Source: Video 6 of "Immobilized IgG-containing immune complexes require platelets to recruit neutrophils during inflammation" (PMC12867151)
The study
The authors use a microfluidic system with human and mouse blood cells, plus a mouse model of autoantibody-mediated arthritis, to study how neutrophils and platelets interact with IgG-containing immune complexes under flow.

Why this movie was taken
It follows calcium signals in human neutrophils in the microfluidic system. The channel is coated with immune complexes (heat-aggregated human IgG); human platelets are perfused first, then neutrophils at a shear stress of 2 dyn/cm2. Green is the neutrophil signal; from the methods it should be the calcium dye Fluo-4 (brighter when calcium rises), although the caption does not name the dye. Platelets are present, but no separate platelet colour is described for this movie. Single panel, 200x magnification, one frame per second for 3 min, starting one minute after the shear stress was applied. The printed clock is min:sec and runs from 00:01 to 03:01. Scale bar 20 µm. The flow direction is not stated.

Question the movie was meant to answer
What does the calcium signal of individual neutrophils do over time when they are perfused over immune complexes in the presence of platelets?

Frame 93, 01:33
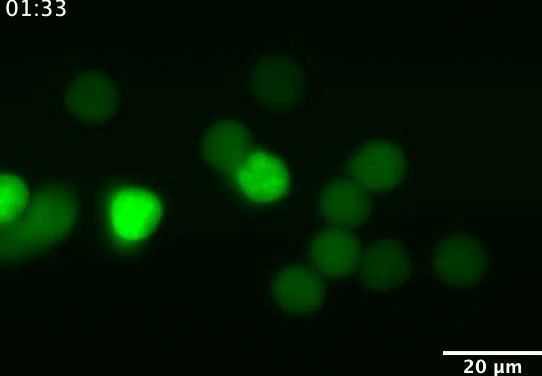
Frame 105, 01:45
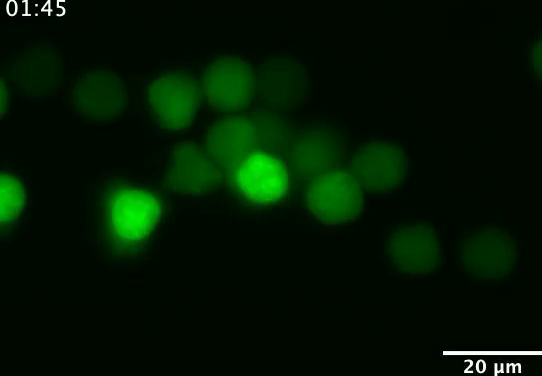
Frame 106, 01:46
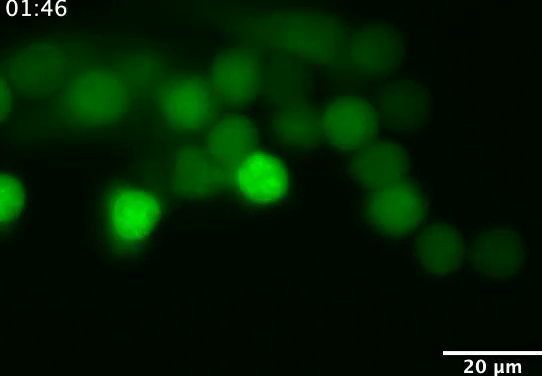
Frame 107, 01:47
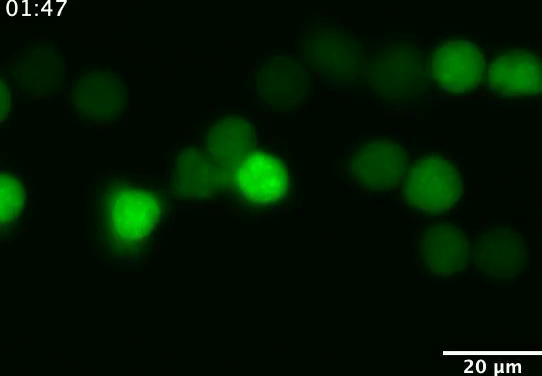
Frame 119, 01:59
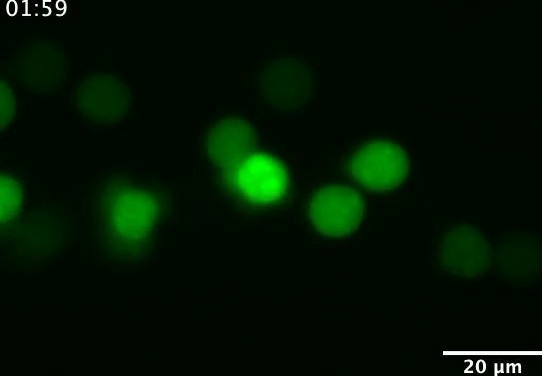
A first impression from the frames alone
Spreading starts around a late, near-saturating calcium rise and continues as the signal falls, as in frustrated phagocytosis. Seen in frames: the upstream cell stays compact through its first rise (about 57-74 s). It gains a diffuse fringe around its second, saturating rise (93-101 s), and the fringe widens until the end while the core dims and shrinks. The first neutrophil stays compact through its long plateau, then shows a fringe only around its third rise (about 105-119 s), which also widens as its signal falls. The fringe is one-sided at first, mostly across the flow rather than dragged downstream. Established knowledge: neutrophils that cannot engulf IgG fixed to a surface can spread over it, called frustrated phagocytosis. Inference: an earlier rise may support adhesion, and a later one may commit the cell to spread, after which high calcium is not needed. A thin lamella at the surface would look blurred if focus is at mid-cell. Glare or dye leak are alternatives.

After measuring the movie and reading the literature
Neutrophils flatten on antibody coating after calcium pulses
In this movie three of twelve white blood cells held on an antibody-coated surface flashed with calcium while round and then spread out flat; such spreading is already known, and the movie does not show that a late or especially strong flash triggers it.

A neutrophil meeting IgG fixed to a surface cannot swallow it, so it flattens over it. The first reader saw fringes around two cells and asked whether this is spreading set off by a late, near-saturating calcium rise.

Untested first: nothing here manipulates calcium, Fc receptors or integrins, marks the membrane, or checks for leakage during spreading. What follows about cause is inference.

The fringe is real in 3 of 12 tracked staying cells. The upstream cell's footprint grows from about 120-165 to about 340 µm2. It is not glare: at frame 67 the cell was almost as bright as at frame 97 but had no skirt, and the skirt is relatively strongest when the cell is dim. Its whole-cell signal ends no lower than its early level. In companion Video 2, with a calcium-insensitive dye by the Methods, round cores gain rimmed skirts: 12 of 33 tracks widen at least 1.4-fold, 7 start wide, 14 stay compact. Total dye stays at a median 0.855 of the start, but the 4 unclipped tracks lose 14-24%, so some leak or bleaching is possible. Spreading remains the best reading.

The core loses 71% of its brightness and the whole cell 48%, so part of the apparent calcium fall is thinning.

The calcium link is weaker than proposed. The upstream fringe starts near frames 77-79, in the trough after the first peak, and that first peak was already near display saturation. The first cell saturated twice without spreading and began below its earlier plateau; the edge cell spread on a decline from 199. Only 2 of 5 cells reaching a core of 240 or more spread, though three peaked just before the end. One early cell pulsed repeatedly and never spread. All 3 spreading cells were among the 4 earliest, so time since arrest explains onset as well as calcium does. What survives is an order in 3 cells: calcium rises earlier, spreading later, continuing as the signal falls.

The paper discusses calcium waves only. Figure S11 arrows this same cell with its fringe visible but undescribed; Figure 2 tests receptor blockade for adhesion, not spreading. That a calcium rise precedes and causes neutrophil spreading is long established (PMC6471475). Spreading on immune complexes, on IgG glass and calcium-linked flattening under shear are known. Only the setting is new.

Decisive tests: interference-reflection footprint with ratiometric calcium, calcium clamped before and after the first pulse, and Fc-receptor or integrin blockade in many cells aligned to arrest.

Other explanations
1. Glare or display saturation (0.03): refuted; no fringe at similar core brightness earlier, strongest fringe/core when dim.
2. Dye leak, lysis or NET release as the fringe itself (0.08): unlikely but not excluded. For: 14-24% dye loss in 4 unclipped movie 2 tracks. Against: bounded rimmed skirts, U's total not below its early level, no significant NET increase in vitro by the authors. No impermeant dye.
3. Focus change (0.05): not global, as neighbours stay sharp; local tilt or height change is not excluded for F. Mid-cell focus probably blurs the lamella (inference).
4. Time since arrest, with calcium running in parallel (about 0.5 as the explanation of timing): the 3 spreading cells are among the 4 earliest; starts at about frame 77 (U), 100-110 (L), 103-109 (F). D, equally early, does not spread, so time alone is not sufficient.
5. Shear dragging (0.03): the fringe begins across the inferred flow and later surrounds U.
6. Integrin or platelet-ligand spreading rather than Fc receptors (about 0.4): not tested here.

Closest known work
Nearest, opened: PMC6471475, a review stating that a transient global calcium rise comes immediately before neutrophil spreading and causes it, citing Kruskal 1986 and Jaconi 1991 (the two originals not opened). Same: rise, then spreading. Differs: not immune complexes plus platelets under flow.
PMC9497066 (opened): neutrophils under shear flux calcium, then flatten (at least 50% area gain); integrin tethers, not immune complexes.
PMC6265255 (opened): FcgammaRIIA and Mac-1 in adhesion to immune complexes under flow and in spreading on them (static area assay); no calcium in passages found.
PMC9455874 (opened): frustrated phagocytic spreading of human neutrophils on IgG glass at about 3 µm2/s. PMC9822988 (opened): the same assay, IgG versus C3b.
PMC5291781 (abstract only): Fluo-4 in neutrophils on P-selectin in flow.
Left as new: only the setting, i.e. pulses and flattening seen in the same cells on immune complexes with platelets under flow, and the order seen in 3 cells.

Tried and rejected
Fixed-threshold area alone jumps when passing cells touch U; repeated with a rolling low percentile. Isolated-cell medians in movie 2 mix populations; replaced by single-cell tracks, cut where totals jump more than 25% between frames, which favours cells with stable totals and so weakens the dye-conservation argument. The 1.4-fold cut-off is mine; several 'compact' tracks grew 1.3-1.4-fold. F's N, NW and W sectors, and many sectors of N and the late cells, are contaminated by neighbours. Movie 1 areas in a check use movie 2's scale, so only their lack of growth is used. Glare, drag and global defocus tested and rejected; leak not fully excluded. No paper found by search combined calcium and spreading on immune complexes with platelets under flow; the search covers open titles and abstracts only.

